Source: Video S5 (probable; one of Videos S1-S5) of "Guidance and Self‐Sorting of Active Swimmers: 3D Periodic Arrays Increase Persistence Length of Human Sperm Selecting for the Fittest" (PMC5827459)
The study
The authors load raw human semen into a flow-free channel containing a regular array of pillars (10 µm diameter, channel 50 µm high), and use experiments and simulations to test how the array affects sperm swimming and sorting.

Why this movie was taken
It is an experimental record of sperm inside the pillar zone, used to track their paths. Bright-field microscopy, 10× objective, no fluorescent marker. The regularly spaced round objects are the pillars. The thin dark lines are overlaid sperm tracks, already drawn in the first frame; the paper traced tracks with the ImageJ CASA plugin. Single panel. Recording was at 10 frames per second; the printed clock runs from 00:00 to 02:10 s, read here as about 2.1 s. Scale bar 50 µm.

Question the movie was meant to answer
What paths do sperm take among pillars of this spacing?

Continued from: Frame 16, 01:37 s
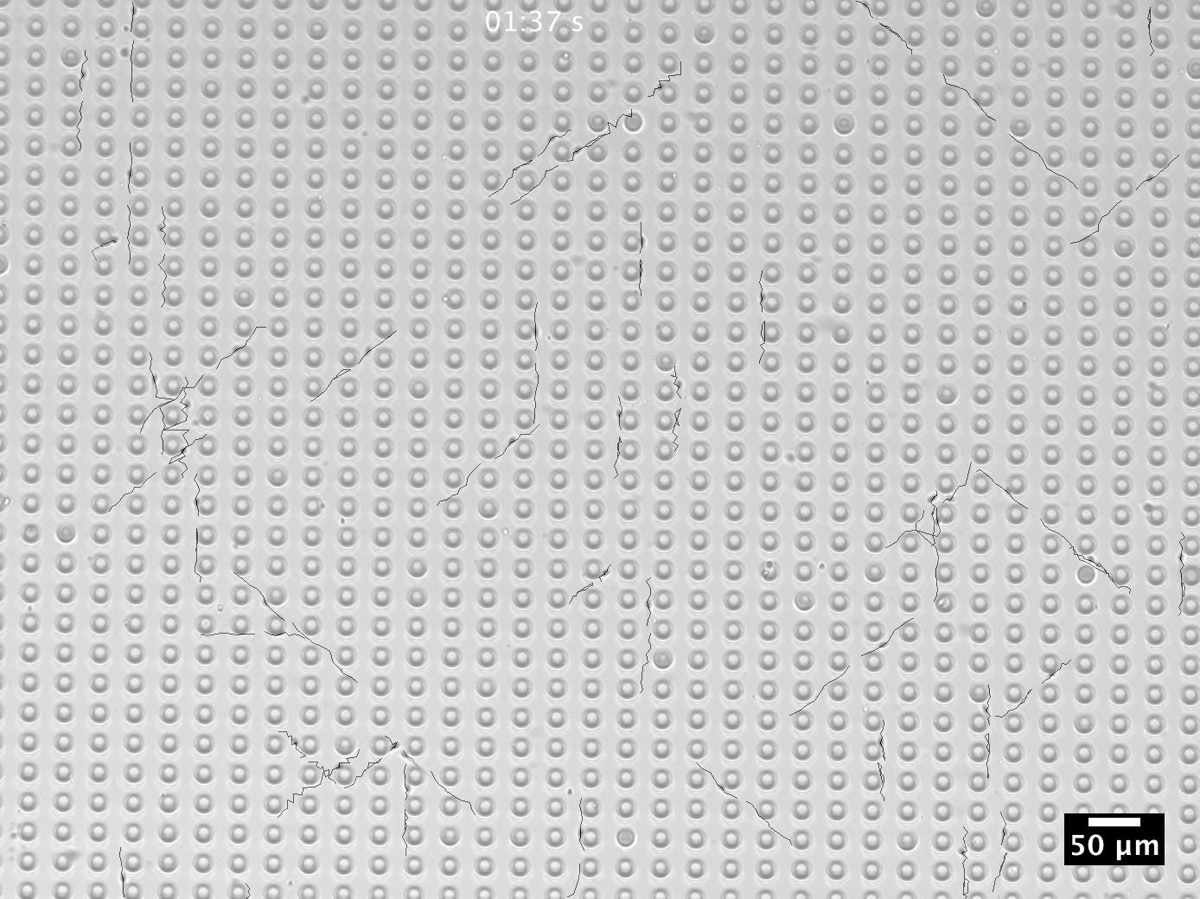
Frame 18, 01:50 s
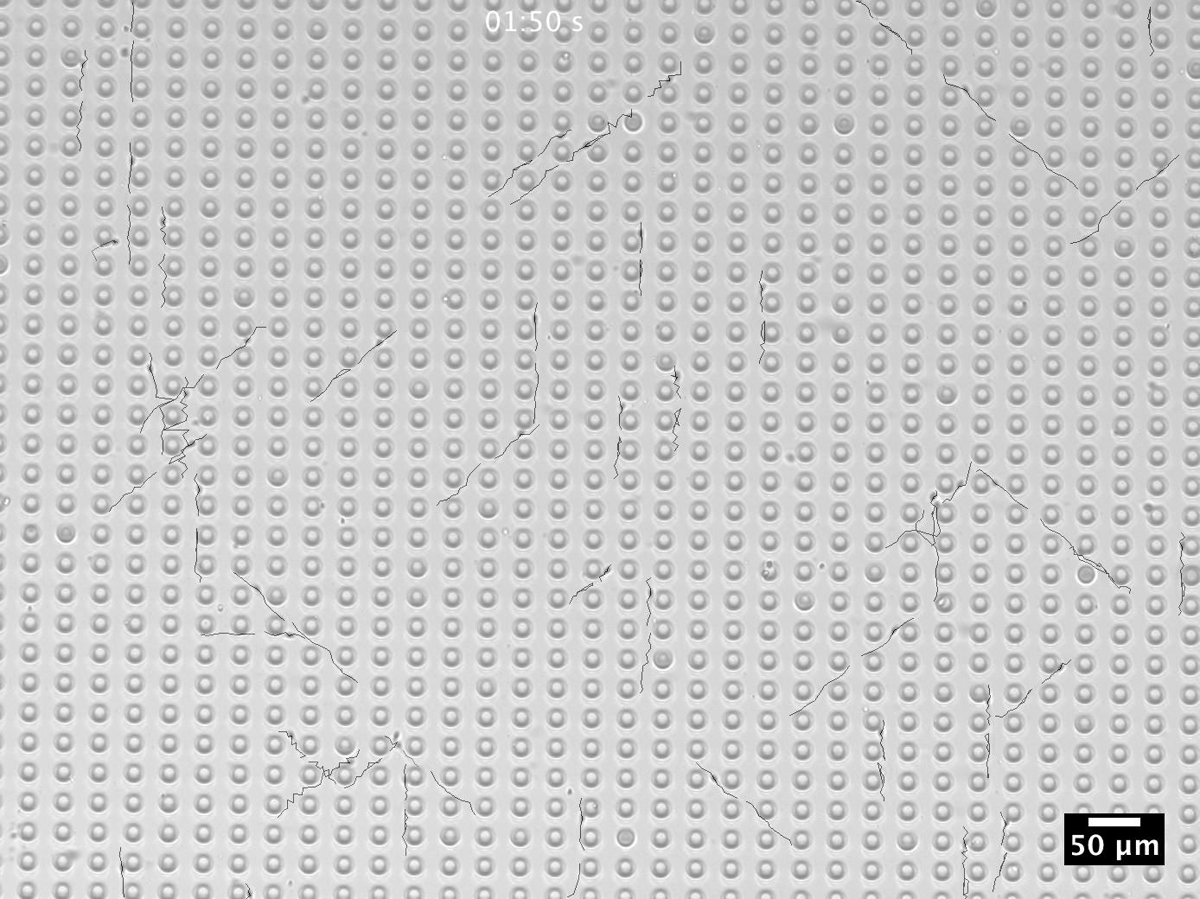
Most sperm keep swimming forward, gaining roughly another 8-12 µm by the scale bar without turning back, so the drive from their flagella still carries them past the pillars. The diagonal swimmer that left the row-wise path continues along its slant. Another diagonal swimmer nears the place where its line meets a straight lane path, but makes no visible turn into that lane. The row-wise cell gains about 8 µm, a little less than its usual step, still heading along the row.

The diagonal swimmer that had paused at a pillar's flank has broken free and gained about 10 µm. Another sperm on the opposite diagonal arrived at the same place, and their heads passed within a few micrometres. Both kept their original headings. The pause, about 0.4 s in all, therefore ended without the pillar redirecting the cell; its continuing beat, the close pass or both may have freed it.

In the jagged cluster, a lane swimmer has almost caught the slower sperm ahead of it. They share one flank, so a slow cell could in principle hold up those behind.

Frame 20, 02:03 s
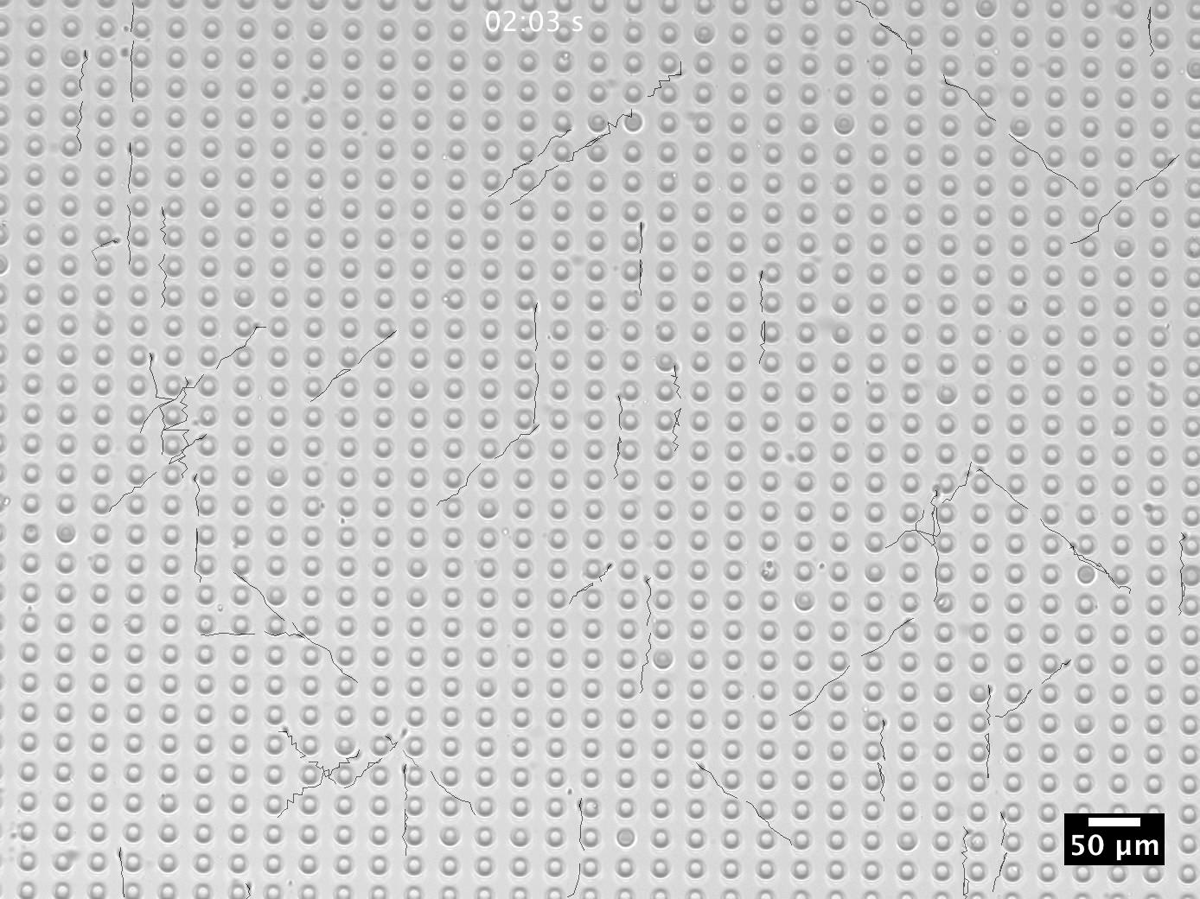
The sperm are finishing their paths still swimming progressively, with clear movers gaining roughly another 8-13 µm by the scale bar. Heads now sit at or near the leading ends of straight and diagonal tracks, so these lines end where recording ends, not where pillars stop cells. A diagonal swimmer has reached the start of a lane path whose own swimmer is at its far end; this shows two cells rather than one turning cell.

Tracked sperm have now covered roughly 50-160 µm over about 2 s, a typical speed near 45 µm/s by the scale bar, or about 35 µm/s if the pillars sit at 22 × 26 µm. Several cells with jagged lines have advanced as far as the rest, so jaggedness does not mean poor motility. Head swing sampled at 10 frames per second could produce it.

The row-wise cell gains about 11 µm and is almost at the end of its line, without having turned. The lane swimmer behind the slow sperm has caught it, and their heads now lie side by side or overlapping.

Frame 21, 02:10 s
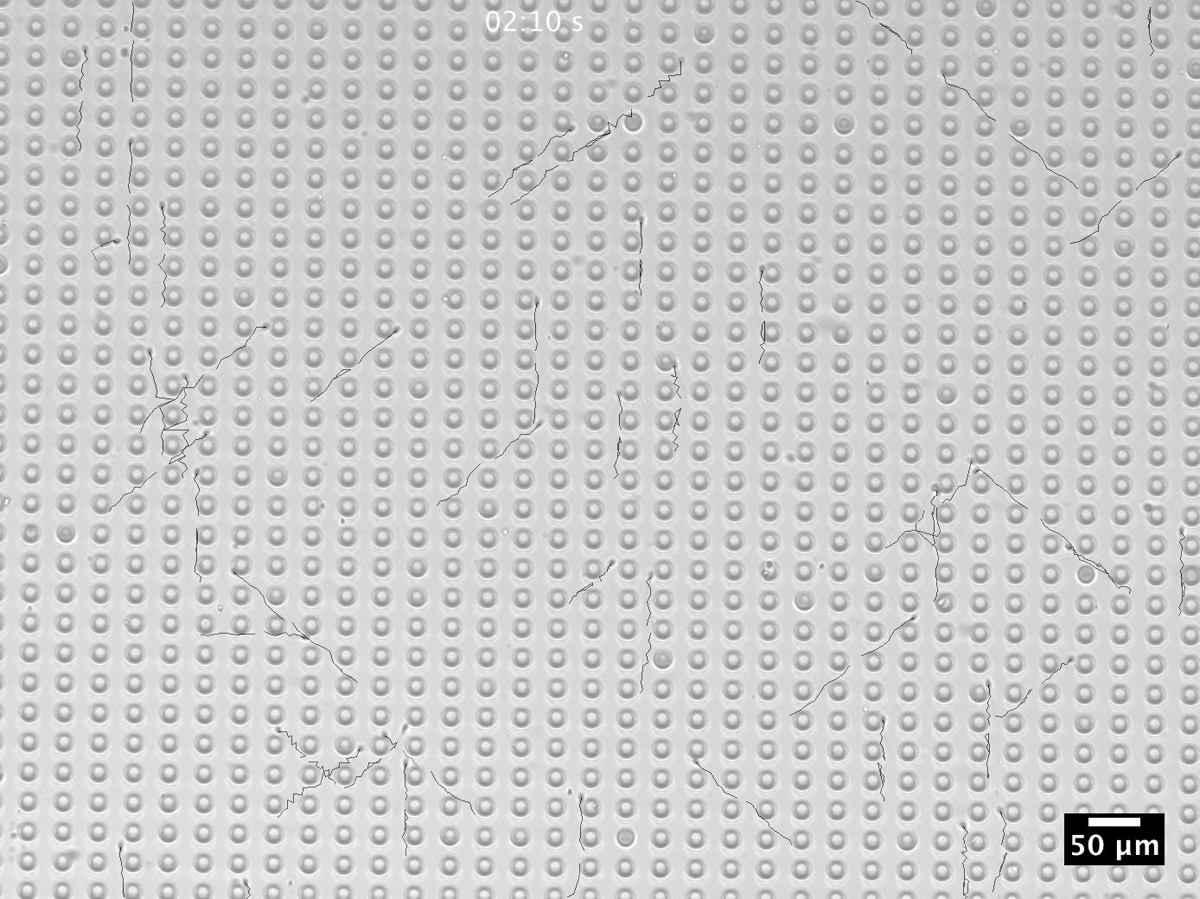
The sperm swim on to the end of the recording without slowing. Movers gained about 6 µm by the scale bar, roughly half the previous step, over about half the time (one frame of about 0.1 s). That gives about 40-55 µm/s, depending on whether the pillar spacing or the scale bar sets the scale. A single step includes some head swing, so this is not evidence that they sped up.

The diagonal swimmer at the start of the lane path has now poked its head just past that line, still on its slant. It is crossing the lane rather than turning into it, which confirms the two-cell reading of that bend. The row-wise cell has advanced another 5 µm to the end of its line, having kept to the row throughout.

Over about 2 s, then, nearly all tracked sperm held straight lane or diagonal headings. One diagonal cell paused at a pillar and resumed, one slowed in a cluster, and one stayed turned against a pillar. Steady beating and a long flagellum spanning the gaps probably sustain the straight paths, and the lane swimmers' closeness to pillar flanks suggests the posts help. The cells were already aligned at the start, so this movie does not show that alignment arising.

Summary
Human sperm swim through this still-fluid array by their own flagellar beating. Dynein motors bend a tail of roughly 55 µm (PMC7299960), long enough to span neighbouring pillars. Over about 2.2 s (the clock's last digits are sixtieths), tracked cells travelled roughly 55-170 µm by the scale bar, typically at 45 µm/s. If the pillars sit at 22 × 26 µm, as their pitch suggests, the bar is too generous and these become 40-130 µm and 35 µm/s. Either is typical of progressive cells.

At 00:00 the heads lay at the starting ends of lines that show paths still to come. By 00:26 one sperm had met a pillar, swung sideways and stopped; it stayed there apart from a short slip along the flank by 01:24. By 01:11 a diagonal swimmer had passed a converging row-wise path without turning, and the row-wise cell kept its own pace and heading to the end. Around 01:24-01:37 another diagonal cell paused at a pillar, then went on by 01:50 as a sperm on the opposite diagonal passed it. By 02:10 most heads sat at their lines' leading ends. None clearly reversed.

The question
Largely answered for this spacing. The array does not match 30 × 26 µm: its pitch ratio is that of 22 × 26 µm and equals the companion movie numbered S3. Tracked sperm took two main kinds of path: along the columns (about 18 cells), or obliquely from gap to gap (about 18), with one along a row. Comparing 00:00 with 02:10 shows the start and end of these journeys; 00:39 to 01:50 shows headings being kept. Bends where paths meet are separate cells (02:03-02:10), and the tangled tracks are mostly separate progressive sperm. The cells were already aligned at the start and there is no pillar-free comparison, but the companion spacings support guidance by the lattice.

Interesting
1. Diagonal paths lie about 39° from the rows, close to the lattice's own diagonal (about 40°). In companion movies the median shifts with the lattice: about 45° where the diagonal is 45°, and 49° where it is 49°. Pillars therefore probably set a few discrete headings. Fairly confident. Test: a rotated lattice and a pillar-free channel.

2. Most column-wise swimmers (16 of 18) keep their heads beside one pillar column, on one side, about 0.3 of the lane pitch from its axis rather than mid-lane. Successive posts might act as an interrupted wall, through tail contact or hydrodynamic attraction. Confident of the position, unsure of the cause. Test: image tails at high speed and magnification.

3. All clear swimmers except the row-wise one head toward the same side of the array, and the companion movies examined show a similar bias. Almost every moving head has a drawn track, so track selection is an unlikely cause. A shared entry side could explain it, as could undetected weak flow (rheotaxis); the stationary specks argue against strong flow but could be stuck. Test: load from the opposite end and add tracer beads.

